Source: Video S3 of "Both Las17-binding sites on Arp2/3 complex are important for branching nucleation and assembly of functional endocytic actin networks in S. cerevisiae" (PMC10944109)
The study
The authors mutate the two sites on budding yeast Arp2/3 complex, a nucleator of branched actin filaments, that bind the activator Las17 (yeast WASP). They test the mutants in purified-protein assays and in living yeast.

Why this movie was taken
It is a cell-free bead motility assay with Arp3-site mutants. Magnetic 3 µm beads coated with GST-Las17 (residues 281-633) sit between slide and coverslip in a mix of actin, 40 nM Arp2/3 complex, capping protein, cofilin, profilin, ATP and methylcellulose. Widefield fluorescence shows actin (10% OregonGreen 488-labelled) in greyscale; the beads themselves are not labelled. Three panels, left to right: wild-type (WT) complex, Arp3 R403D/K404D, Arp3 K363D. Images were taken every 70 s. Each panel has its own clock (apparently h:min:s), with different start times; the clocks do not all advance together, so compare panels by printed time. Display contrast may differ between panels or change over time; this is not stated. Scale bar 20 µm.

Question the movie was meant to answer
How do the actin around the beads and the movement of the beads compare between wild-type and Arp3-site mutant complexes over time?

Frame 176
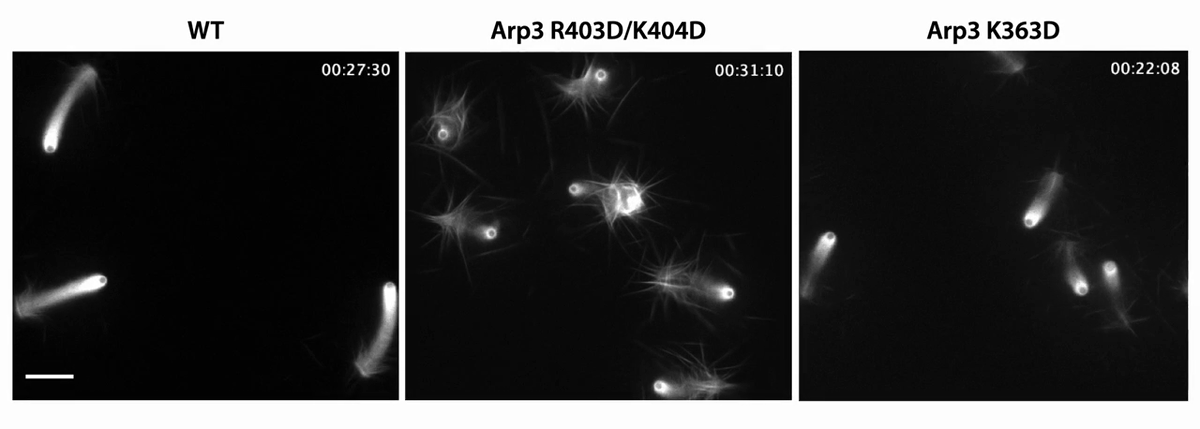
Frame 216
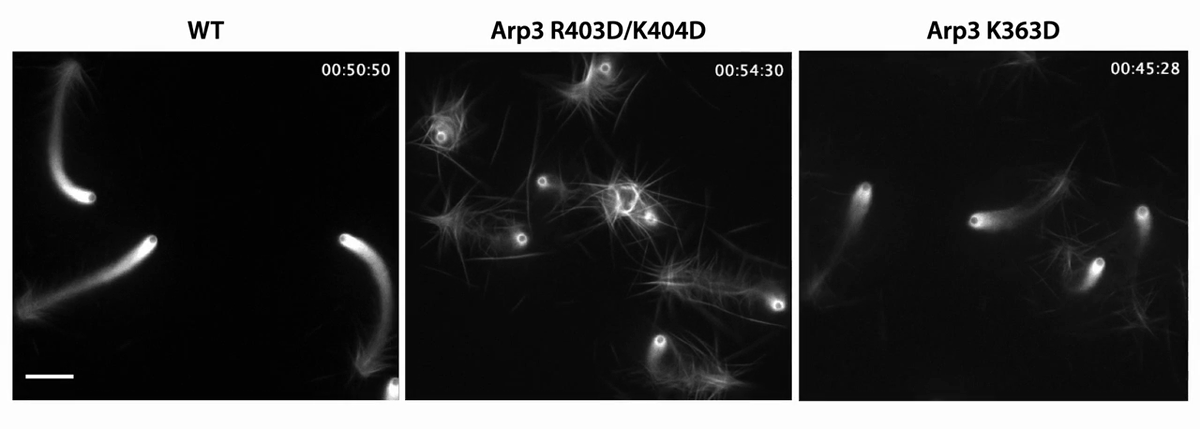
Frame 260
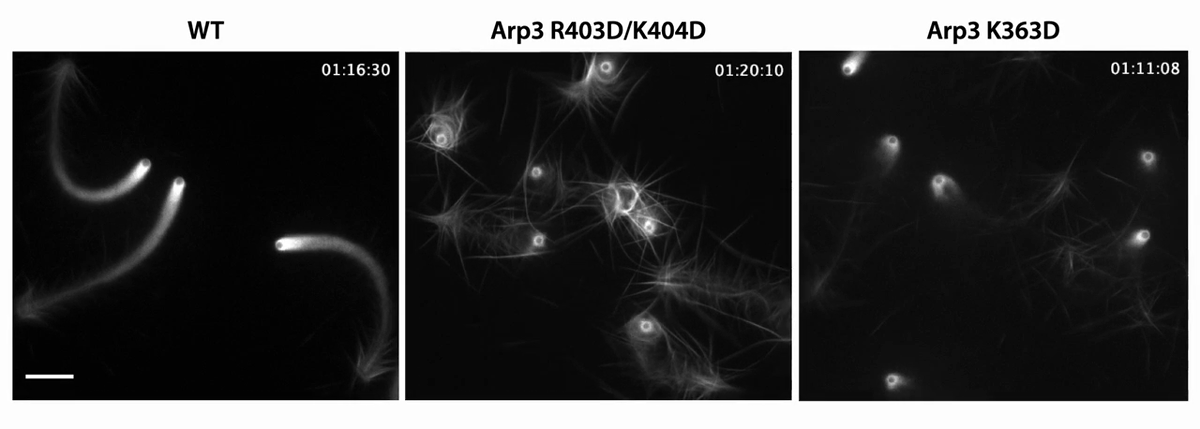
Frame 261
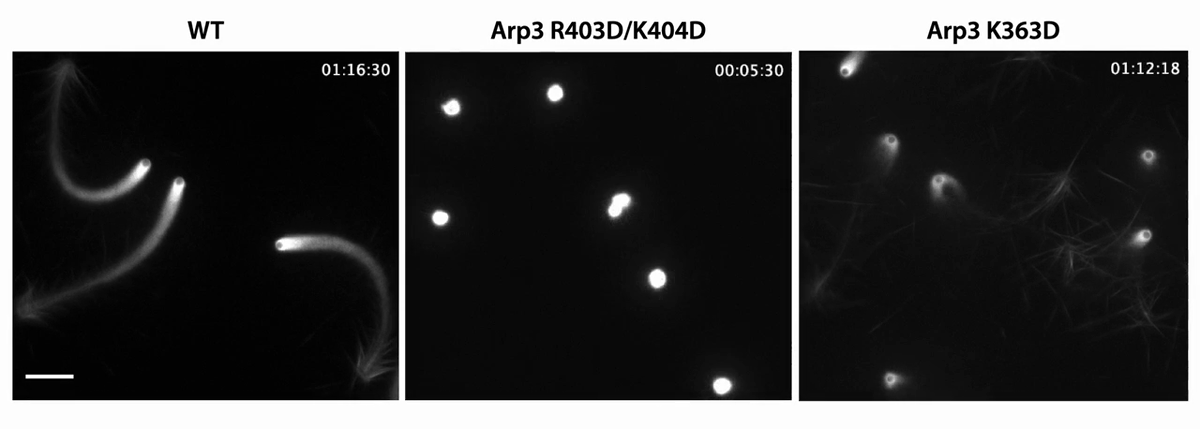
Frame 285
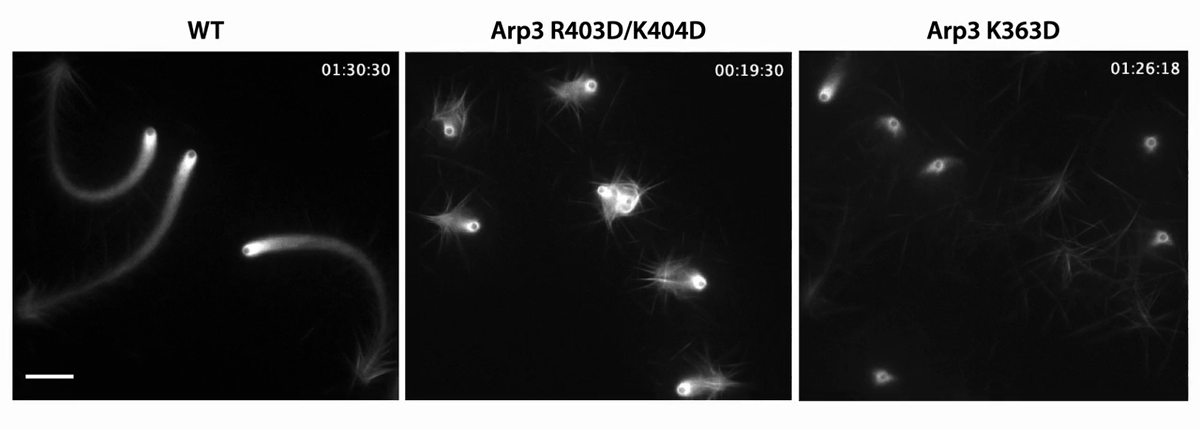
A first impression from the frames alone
K363D tails lose signal over a much shorter length than wild type at similar bead speed. Seen: at matched printed age K363D beads move at close to wild-type pace, but their bright actin is confined to a short plume while wild-type tails fade gradually over tens of µm. Inference: the K363 site may set network density or resistance to disassembly more than growth rate, so speed alone would miss the defect. Force probably needs only the youngest network. The gradient within one frame is less exposed to contrast changes than comparisons between frames.

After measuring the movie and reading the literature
Arp3 K363D actin tails fade about twice as fast
In this one movie, four of four beads driven by the Arp3 K363D complex moved at roughly 85% of normal speed at mid-movie but left bright actin tails less than half as long as those of three normal beads, mainly because the actin left behind was lost about twice as fast; why it was lost faster was not tested.

The cause of the effect is untested: no movie here measures branch density, free cofilin or wild-type complex at a lower dose, and K363D appears in one field only. What follows is about four K363D beads and three wild-type beads.

A bead pushed by branched actin leaves a tail whose length depends on how fast the bead travels and how long the actin survives. The first reader saw that K363D beads keep near wild-type pace with only a short bright plume. At 43-57 min this is so. Speeds were 1.17-1.22 µm/min in wild type and 0.87-1.28 in K363D. Decay lengths were 20-22 µm against 6-9 µm, with 4 of 4 K363D beads shorter; gamma and background changes leave the ratio near 2.5.

Watching fixed spots after the bead has passed separates survival from speed. Because wild-type pixels saturate near the bead, I repeated this with saturated material removed. For actin laid down at 45-60 min, loss over age 4-10 min was 0.062-0.067 per minute in wild type and 0.142-0.213 in K363D, 4 of 4 higher.

Several measurements weaken the picture. Removing saturation raised early wild-type loss for the 20-45 min deposits to 0.069-0.089, narrowing the gap. Late loss (age 16-24 min) overlaps wild type in one or two K363D beads. Bead F runs over older actin, and F and G overlap wild type when sorted by brightness. At 12-20 min one K363D tail was as long as wild type. K363D beads also slow to half speed after 70 min.

Other mutants point both ways. Three ARPC1 W142A/V144A beads have shorter tails but fade per minute almost like wild type (scale assumed). Two R403D/K404D beads fade fast at first, then plateau on bundles, so fast fading may not be special to K363D.

The paper plots lower K363D speed and about half the surface polymerisation (Fig. 6), and one picture shows a short tail (Fig. 7A). I found no tail length or loss rate. "Growth normal, stability impaired" is too strong, since growth is reduced too.

The likeliest cause is already known: sparse networks fall apart sooner in cofilin while speed changes little (PMC6417862). Density near 0.7 of wild type, inferred from Fig. 6, would predict about the factor seen, but dimmer parts of wild-type tails do not fade faster. Wild-type complex diluted to match K363D brightness would decide.

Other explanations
1. Slower travel shortens tails. Against: about 15% slower on average, 2.5-fold shorter, and fixed spots fade faster. As main cause 2%.
2. Display, saturation, background. For: contrast unstated; WT saturation did bias early WT loss low. Against: 4 of 4 persists in saturation-free data and under gamma and background changes. 3%.
3. Chamber-wide state, such as more free cofilin when less F-actin is present. For: 6 µM cofilin vs 7.4 µM actin; networks deplete cofilin; one field per genotype; R403D/K404D also fades fast early. Against: the ARPC1 W142A/V144A field does not. 22%.
4. Intrinsically weaker mutant branch junctions. No test here separates it from sparse branching. 10%.
5. Spreading or remodelling into loose filaments. For: half-maximum width 5-8 µm vs about 5 µm (unreliable where WT saturates), and free filaments in the field. Against: summing over a wide strip still gives short tails. 12% as main cause.
6. Photobleaching: same stated exposure and WT persists. 1%.

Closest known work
Nearest: PMC6417862 (opened by passages). Same: with cofilin, sparser Arp2/3 networks reach much shorter lengths although growth speed depends weakly on density. Differs: density set by activator patterns, WT complex, length set by fragmentation at the rear. 
PMC8193582 (opened by passages). Same: an Arp3 change (Arp3B) gives short tails by faster disassembly with equal assembly in vitro. Differs: vaccinia tails in cells, needs MICAL2 and coronin 1C, absent here. 
PMC5608943 (not opened; abstract): network density and steering. 
PMC10944109 (source, opened): K363D speed and surface assembly. 
Left as new: only that a WASP-site point mutant, K363D, shows this uncoupling of tail persistence from speed, in one field.

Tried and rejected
Looped passes as repeats (same frames replayed). Fits beyond about 16 µm for F and G (tracks cross older actin). First S4 tracks: wa stuck, wc leaves the frame, W142 redone with waypoints. Slow Arp2 V142A/Y146A and ARPC1 F183A beads: no reliable loss rate, as young material lies inside bead glare or bundles. Absolute brightness between panels: display scaling unstated. My earlier age 4-10 min WT rates for 20-45 min deposits: biased low by saturation, corrected in a check.

